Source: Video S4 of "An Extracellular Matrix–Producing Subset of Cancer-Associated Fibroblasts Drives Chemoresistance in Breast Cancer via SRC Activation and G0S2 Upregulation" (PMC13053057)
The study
The authors grow human triple-negative breast cancer cell lines in a 3D collagen gel inside a microfluidic "tumor-on-chip", with or without primary fibroblasts isolated from patients' breast tumors, add chemotherapy drugs and film the cells.

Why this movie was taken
It is one of four matching conditions (Videos S1-S4: cancer cells alone or with fibroblasts, untreated or with doxorubicin). This one is the co-culture of MDA-MB-231 cells with extracellular matrix-producing myofibroblasts (ECM-myCAFs), seeded at about 3.5 cancer cells per fibroblast, in 2 µM doxorubicin. Cancer cells were prestained with CellTrace (red). Fibroblasts are unstained and visible only in transmitted light (grey). A caspase-3/7 reporter in the medium turns apoptotic cells green. Single panel, 5x objective. Images were acquired every 30 min; the file has 73 frames and the printed clock runs from 0 to 72 h, so probably one frame per hour. Scale bar 100 µm. The fibroblast donor is not stated.

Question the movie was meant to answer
What happens to the cancer cells and the fibroblasts during 72 h in doxorubicin when they are cultured together, and which cells turn green, when and where?

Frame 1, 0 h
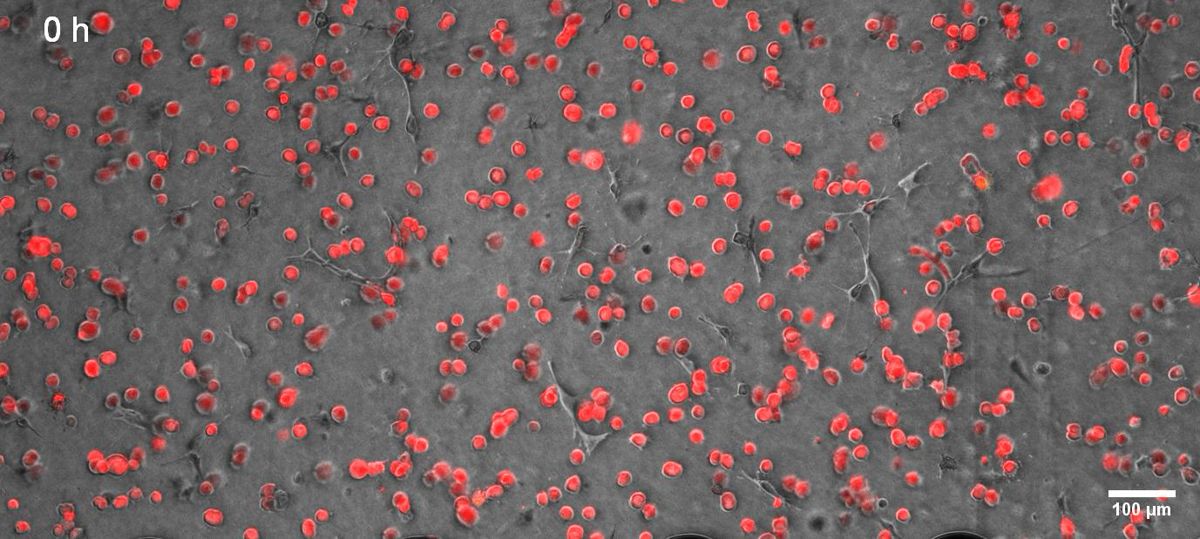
The system is a minimal piece of triple-negative breast tumor: MDA-MB-231 cancer cells and patient-derived ECM-myCAFs sharing a collagen gel. MDA-MB-231 cells are mesenchymal-like and, in many collagen cultures, elongate, migrate and divide once they grip the matrix through integrins. ECM-myCAFs pull on and remodel the matrix, and secrete matrix proteins and soluble factors that can change how neighbouring cells survive stress. Doxorubicin intercalates into DNA and traps topoisomerase II, producing double-strand breaks. Damaged cells may arrest, repair, or activate caspases-3/7, which the reporter detects. The experiment asks which outcome each cell type reaches, and whether fibroblasts alter the cancer cells' fate.

At the start, nearly all cancer cells are intact, CellTrace-labelled and round, singly or in small clusters, as expected of cells recently embedded and not yet spread; only a few are elongated or irregular. The far scarcer fibroblasts have already extended long, branched processes through the gel, some touching cancer cells, so they are probably already attached and pulling on collagen. Caspase signal is almost absent, with only two positives: one beside a fibroblast-rich area on the right side of the gel, and a fainter one overlapping a CellTrace-labelled cluster near the lower edge. Both are probably casualties of handling rather than of the drug. Drug-induced DNA damage, if begun, has not yet led to widespread apoptosis.

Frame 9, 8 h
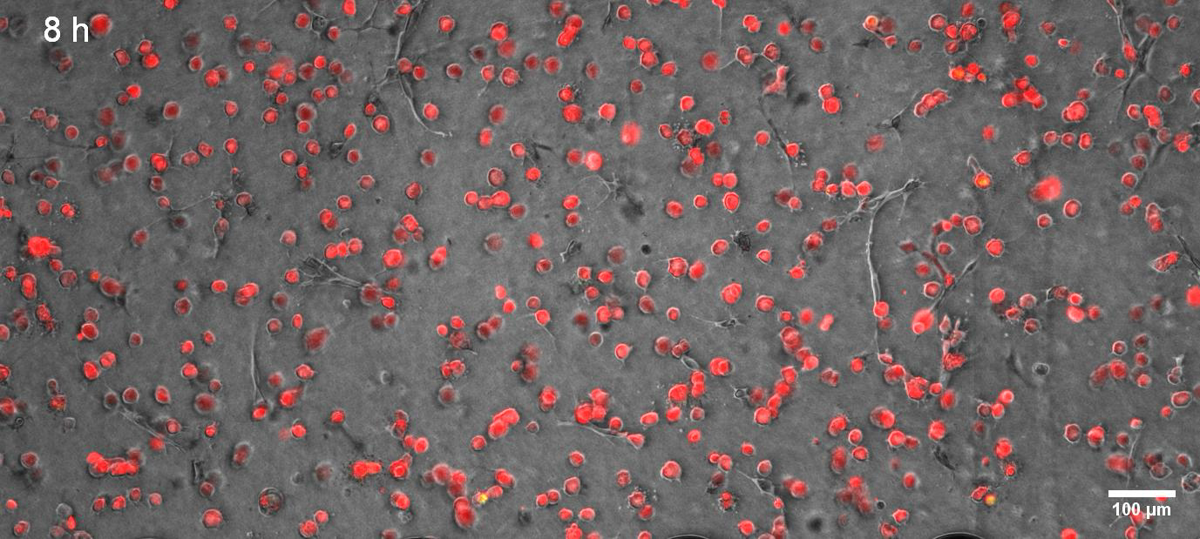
The fibroblasts are the active partner over these first 8 h, so doxorubicin has not yet stopped their actin-driven motility. They extend, retract and reposition processes within an hour or two. In the right half of the gel, one fibroblast retracts its side branches and its body slides along a process shared with a neighbour. From about 4 h another fibroblast joins them, leaving a long, thin strand that runs past one cancer cell toward the next cluster. The cancer cells along it barely move, so any pull on them is weak or absorbed by the collagen.

Most cancer cells remain round and in place. A few grow short protrusions or turn ragged, notably in a fibroblast-associated cluster, without caspase signal; this could be early spreading or damage.

Caspase-3/7 activation stays rare, with a handful of positives appearing one by one, mostly overlapping CellTrace and scattered. The two initial positives persist, and the one near the lower edge brightens within the first hour, supporting damage that began before filming. DNA damage generally takes longer to trigger apoptosis, so most cancer cells are probably still in checkpoint signalling.

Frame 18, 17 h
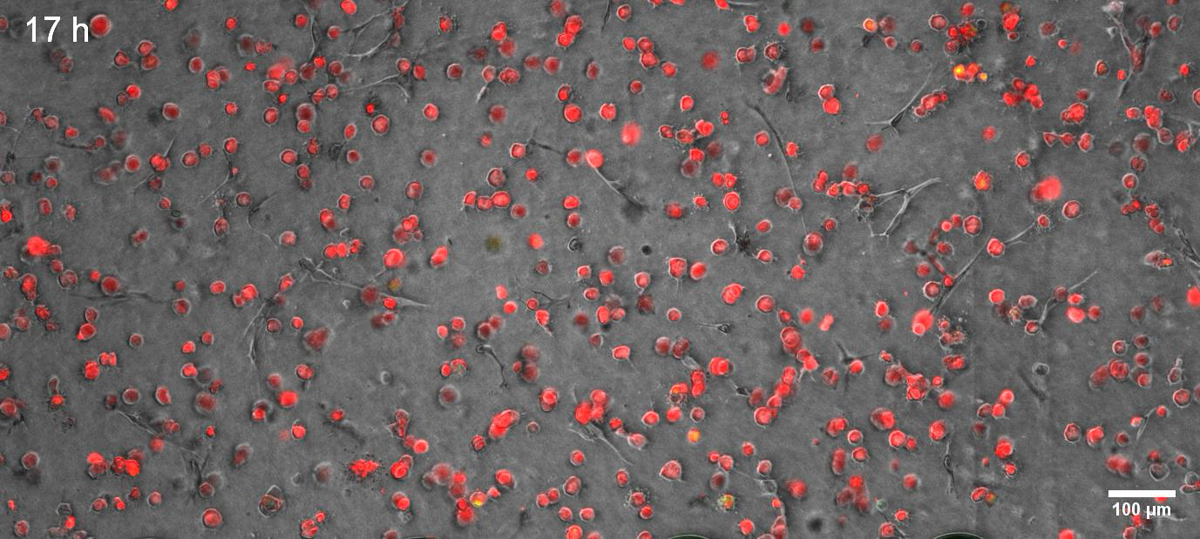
The fibroblasts keep remodelling their contacts in doxorubicin, so their adhesion and actomyosin machinery still works at 17 h. The long strand noted earlier is withdrawn step by step from about 10 to 16 h, yet the cancer cell at its tip stays put, supporting weak attachment or a matrix that holds the cell. Nearby, two other fibroblasts extend straight processes, one of them past one cancer cell toward the next.

Most cancer cells remain round and caspase-negative, but dying ones are more frequent. The ragged, fibroblast-associated cluster breaks into granular fragments with little reporter signal, making damage likelier than spreading there; non-apoptotic death or a missed caspase pulse could explain it. Caspase-3/7 activation still appears in scattered cells: one turns strongly positive at 11 h and fades within about five hours, perhaps as its contents leak, whereas others stay positive. Counts at a single time therefore underestimate total apoptosis. Positives occur both near fibroblasts and away from them, with no clear spatial preference.

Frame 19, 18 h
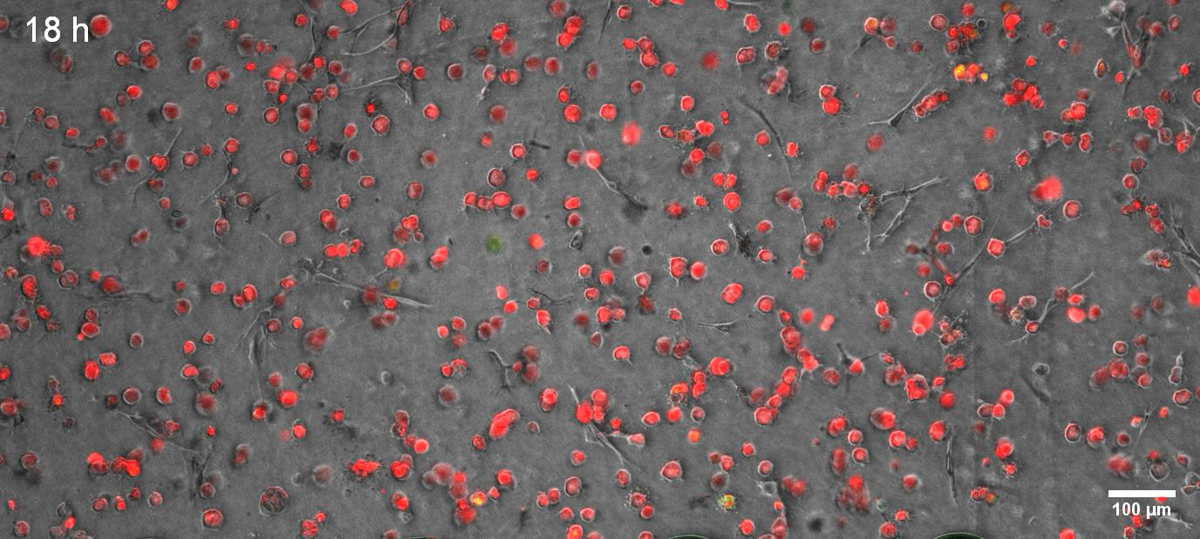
The fibroblasts are still exchanging contacts quickly, so an 18 h exposure has not stopped their cytoskeletal remodelling. In the right half of the gel, a bridge joining two fibroblast processes opens within the hour and the freed branches point separately into the collagen. Farther left, a compact fibroblast stretches into a thin spindle, probably by pushing out protrusions and gripping new matrix. The cancer cells around them hold position, so this traction still does not displace them.

Among the cancer cells, damage advances one by one. In a ragged cluster, one side swells into a pale, CellTrace-poor bulge without reporter signal, suggesting blebbing or loss of membrane integrity rather than clear caspase-driven death. Near the middle of the gel, away from obvious fibroblasts, caspase-3/7 signal about doubles within the hour in a body lying out of the focal plane. It was plainly CellTrace-labelled and caspase-negative at 16 h and dims in CellTrace as the reporter rises, so it is a cancer cell whose proteins, to which the dye is bound, may already be leaking or degrading. Most cancer cells remain round and caspase-negative.

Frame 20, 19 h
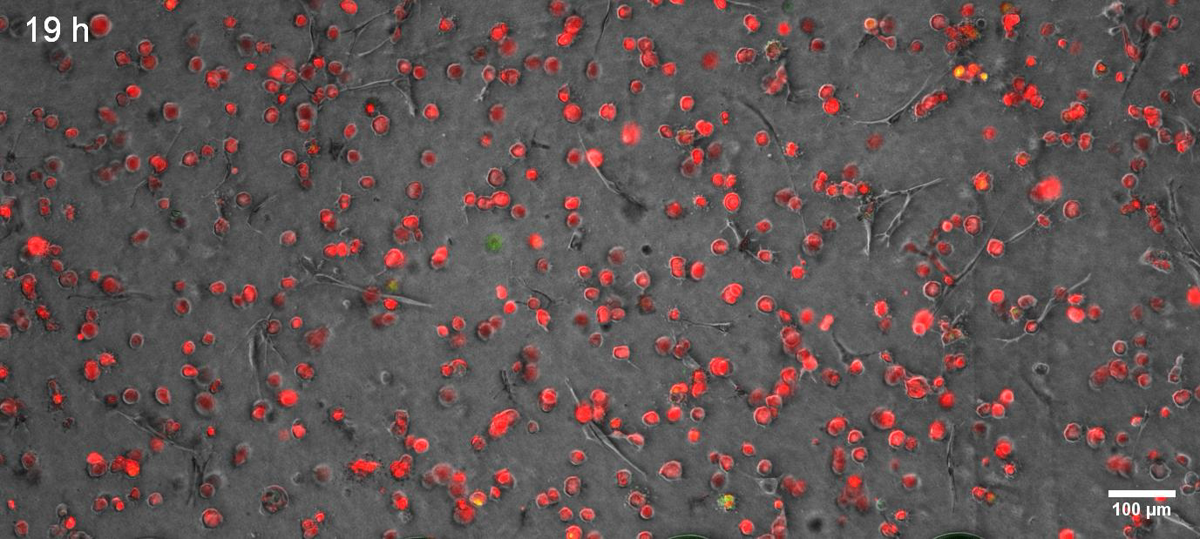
The fibroblasts keep probing and polarising in doxorubicin, so their actin and adhesion machinery is still working at 19 h. In the right-central gel, a compact fibroblast stretches out: its upper process lengthens and forks, and a thin new one reaches a nearby cancer cell. Below it, another fibroblast extends a process roughly 20 µm toward a cancer-cell pair, while a small spindle advances at one end and withdraws its opposite tip, probably by coupling actin-driven protrusion to rear contraction. The contacted cancer cells hardly move, so these contacts may be exploratory rather than strongly pulling.

Cancer cells also change their surfaces: one loses a short protrusion, and the pale bulge on a ragged cluster is no longer distinct. That favours a transient bleb or rearrangement over the membrane rupture suggested at 18 h, though a shift in focus is possible.

Caspase-3/7 signal persists in established positives, without a clear new wave, and most cancer cells remain round and negative.

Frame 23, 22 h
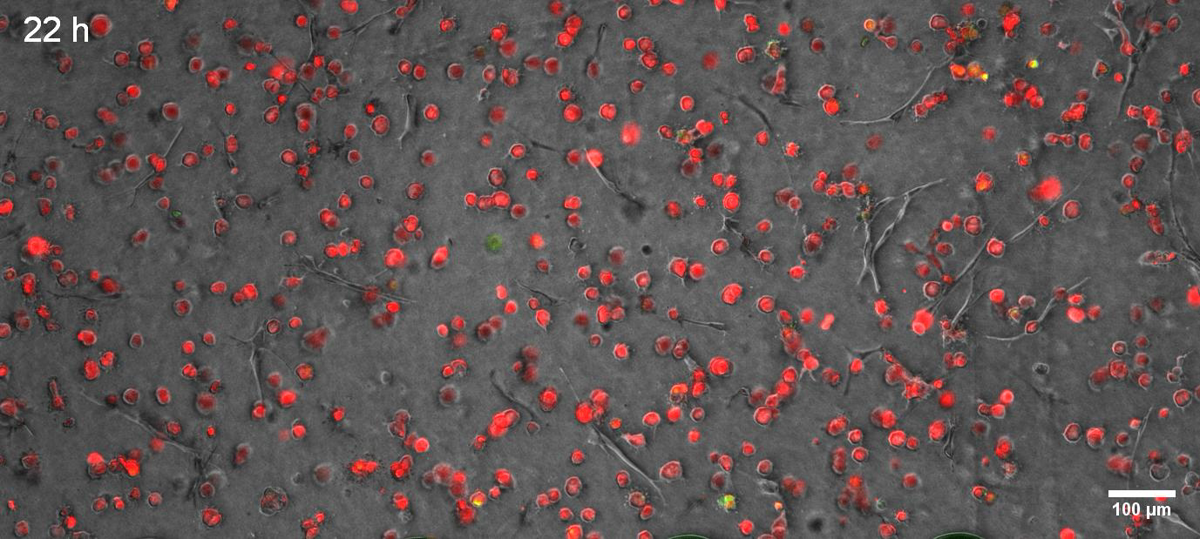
Most fibroblasts are still repolarising at 22 h, but one has now died. High in the right half of the gel, a small unlabelled spindle touching cancer cells, which had probed the collagen since the start, loses all its processes between 19 and 20 h and collapses into a compact body. Caspase-3/7 signal appears in it at 21 h and rises by 22 h. It never carried CellTrace, so this is most probably fibroblast apoptosis: detachment and collapse first, detectable caspase activity an hour or so later.

Its neighbours keep working adhesion and actin machinery. The two branches that separated at 18 h align and overlap again, sending tips more than 50 µm farther into the collagen in three hours, perhaps guided by the same aligned fibres. Below them, a fibroblast withdraws its upper process and grows a new one on the opposite side, while its arm toward a cancer cluster persists.

In that cluster, a large cancer cell becomes spiky and granular without clear reporter signal. It is probably degenerating, though the reporter may lag or miss its caspase pulse. Elsewhere, cancer cells activate caspase-3/7 singly: a bright positive appears at upper right at 21 h, and others emerge by 22 h, one in a cluster left of the repolarising fibroblast. An older positive beside a fibroblast fades, again hiding cumulative death. Most cancer cells remain round and negative.

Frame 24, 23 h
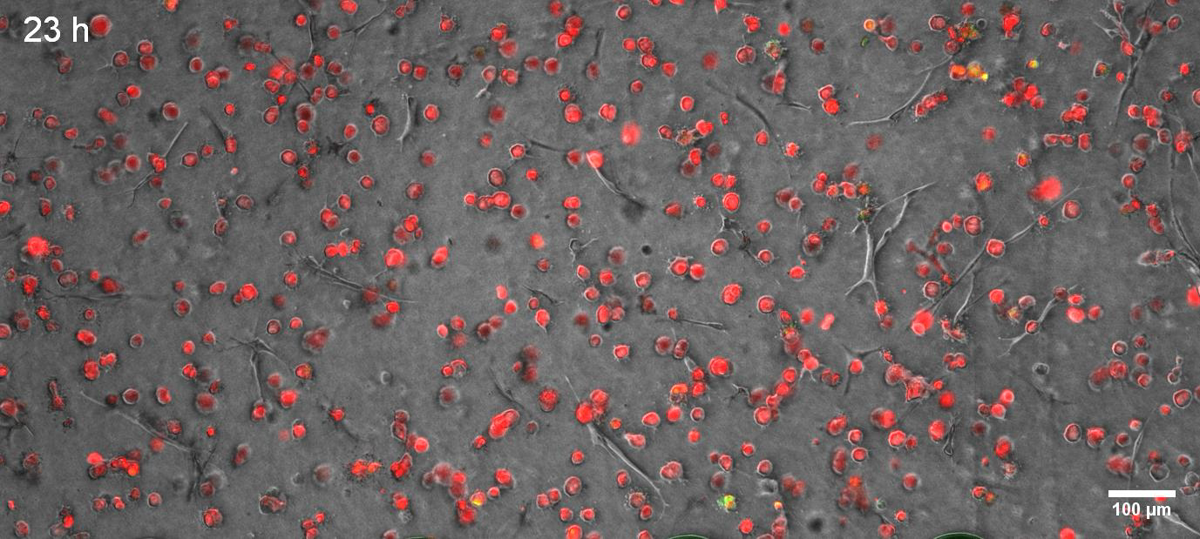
Most fibroblasts are still converting protrusions into new contacts at 23 h, while the one that collapsed at 20 h gains more caspase-3/7 signal and sends out no new process, as expected of a dying cell. In the right-central pair, the aligned arms draw together into one thick trunk that forks at its lower end. One branch advances about 20 µm to reach a ragged cancer cell, which does not move; the other swings outward into open collagen. This suggests the leading edge splits to probe two paths. To the right of the pair, another fibroblast shortens its arms, probably by actomyosin contraction, so the population is not advancing in concert.

The cancer cells show little new apoptosis. Instead, caspase-3/7 signal drops within the hour in several positives, including the bright one at upper right. The cancer cell mid-gel that activated at 17 h loses its reporter and most of its remaining CellTrace in the same hour, which favours sudden failure of its membrane, about six hours after activation, over simple fading of the reporter. One negative cancer cell gains a fringe of short protrusions, compatible with early spreading or blebbing.

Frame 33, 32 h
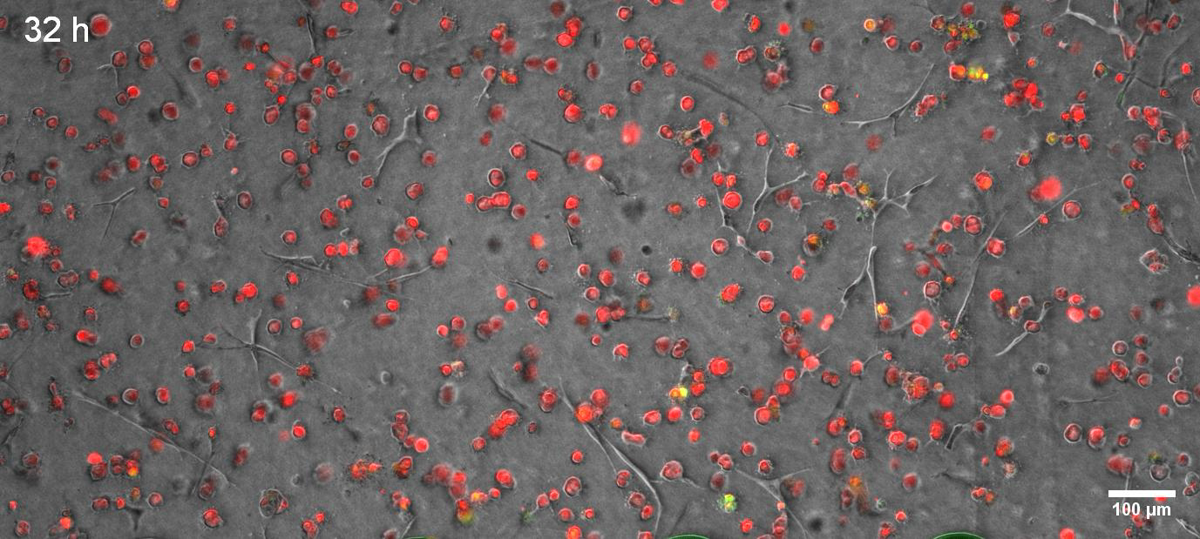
The fibroblasts as a population keep their motility through 32 h of doxorubicin, but single ones are failing while apoptosis slowly accumulates among the cancer cells. The fibroblast that collapsed at 20 h brightens in caspase-3/7 until 27 h, turns diffuse at 28 h and has nearly lost its signal by 30 h, a complete death lasting about ten hours. Near the right edge, another fibroblast withdraws its long lower process between 27 and 28 h, and from 31 h a weak caspase signal fills the shortened end.

In the right-central pair, the shared trunk comes apart: by 28 h one process has straightened past the contacted cancer cell, while a shorter branched part lies separately beside it. By 32 h the lower arms form a fork again and the upper end fans out, so these are temporary contacts rather than a stable fusion. To their left, a compact fibroblast spreads into long branches among cancer cells, probably by gripping new collagen.

The ragged cancer cell contacted at 23 h activates caspase-3/7 by 26 h and stays positive. Fibroblast contact therefore did not rescue it, but its earlier raggedness suggests it was already damaged, so contact need not be the cause. Other cells turn on singly, one near the lower edge for only a few hours, consistent with unsynchronised damage responses. More cancer cells look rough or granular, yet most remain caspase-negative.

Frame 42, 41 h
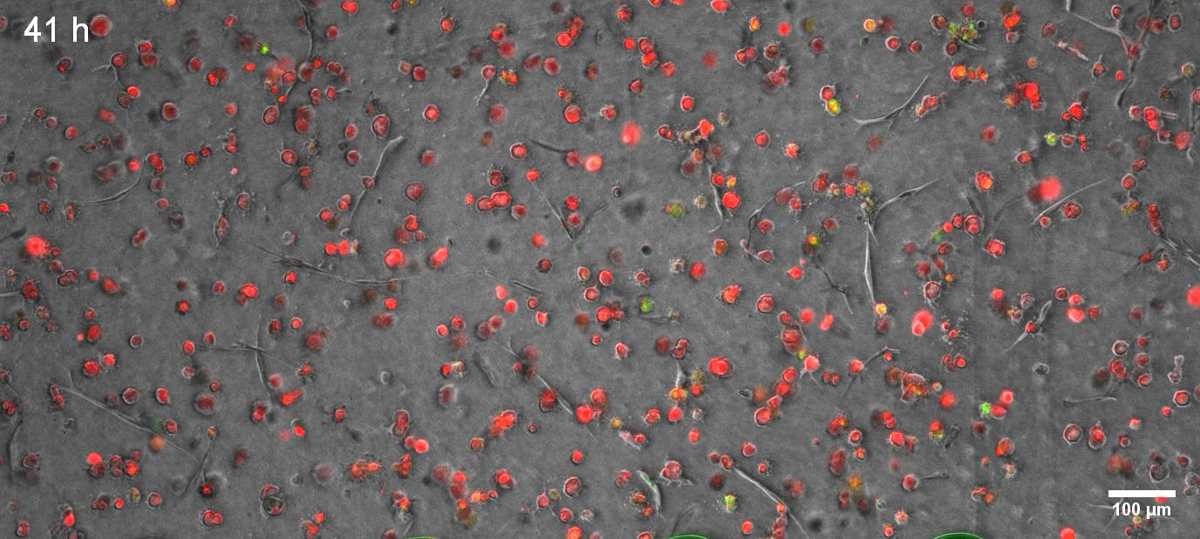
Apoptosis keeps accumulating one cancer cell at a time, and a large fibroblast now dies in full view. Near the lower edge, a smooth, arched fibroblast more than 150 µm long snaps back between 35 and 36 h into a thick, ragged remnant of about 70 µm. Caspase-3/7 signal follows along its own body from about 38 h and is still rising at 41 h, and no CellTrace accompanies it. The order, sudden loss of adhesion and then detectable caspase activity, repeats that of the smaller fibroblast at 20 h. Near the right edge, the fibroblast end that was weakly positive from 31 h loses its signal by 36 h and stays as a short dark spindle.

Among the cancer cells, a dim CellTrace-labelled cell mid-gel gains caspase-3/7 signal, clear by 38 h; another, toward lower right, is bright by 38 h. An older bright positive loses most of its signal between 38 and 40 h as a neighbour weakly turns on, so deaths are still undercounted. One negative cancer cell abruptly loses CellTrace by 34 h and leaves a pale granular body, suggesting membrane rupture without a detected caspase pulse.

The right-central fibroblast fork separates by 38 h into a straight process still touching the caspase-positive cell and a spindle in open collagen, fitting two independently moving cells. Nearby, a branched fibroblast folds into an arch, then thins and curls; the long strand farther right largely disappears after 36 h. Neither shows caspase signal, so these could be retraction or early damage.

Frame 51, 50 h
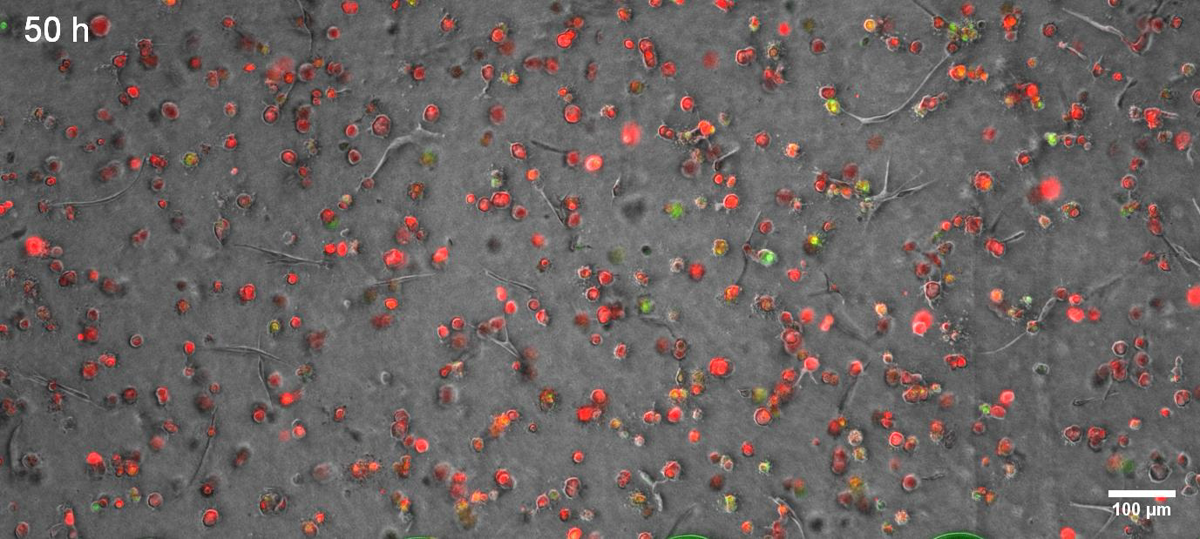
Apoptosis keeps accumulating one cancer cell at a time, while the surviving fibroblasts still reshape quickly at 50 h. The arched fibroblast that snapped back at 36 h reaches its strongest caspase-3/7 signal at 42-43 h, loses most of it by 44 h, and remains as a short, ragged body that sends out no new process, so it is dead.

In the right-central gel, the fibroblast holding the caspase-positive cancer cell first grows extra tips at its upper end by 44 h. By 46 h it has lost its roughly 150 µm lower process, becoming a star-shaped cell with several arms. It goes on moving without caspase signal, so here fast withdrawal is probably adhesion release followed by actomyosin recoil rather than death. The contacted cancer cell stays put, so the process was not dragging it.

To the left, the arched fibroblast beside the cancer cells straightens again by 46 h, making the damage I considered at 41 h less likely there. A cancer cell beside it, caspase-negative at 48 h, turns on at 49 h and is strongly positive, pale and swollen by 50 h: activation was abrupt, and fibroblast proximity did not prevent it. Weaker positives now also appear in the left half, whereas the bright lower-right positive dims. Many cancer cells remain round and negative.

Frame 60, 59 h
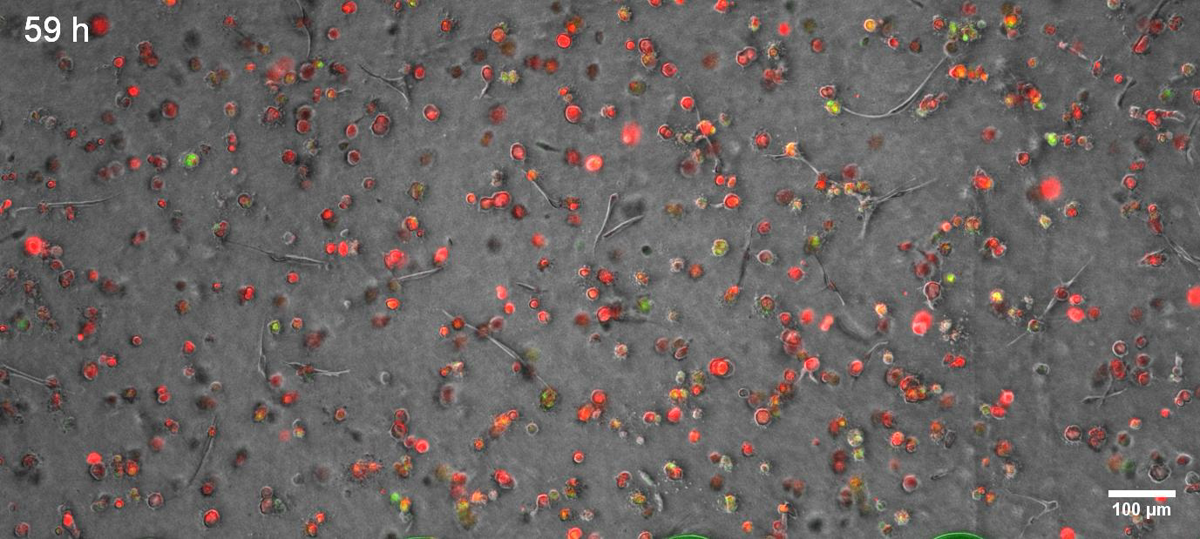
Most fibroblasts still polarise quickly at 59 h, while caspase pulses keep removing individual cancer cells and, occasionally, a fibroblast. In the central gel, a compact fibroblast extends a process roughly 100 µm long by 53 h and converges with a neighbour's arm. The resulting V persists for several hours, then opens into two nearly parallel arms, suggesting temporary contact and independent movement. The neighbour's tip leaves behind a weakly caspase-positive body, so that signal probably belongs to another cell.

Above and to the left of them, an unlabelled fibroblast process that had lain extended for hours shortens after 54 h, carries faint caspase-3/7 signal along its length at 57-58 h, and is a compact dark spindle without signal by 59 h. It is probably a fibroblast dying: collapse, weak activation and fading follow within about five hours, although the signal is faint.

Below the V, a CellTrace-labelled cell turns weakly positive by 52 h, peaks at 54 h and loses its signal by 56 h, while the swollen positive that turned on at 49 h fades mainly between 54 and 56 h. Probably their membranes leak after caspase activation. New or stronger positives appear in the left half, yet many round cancer cells remain negative.

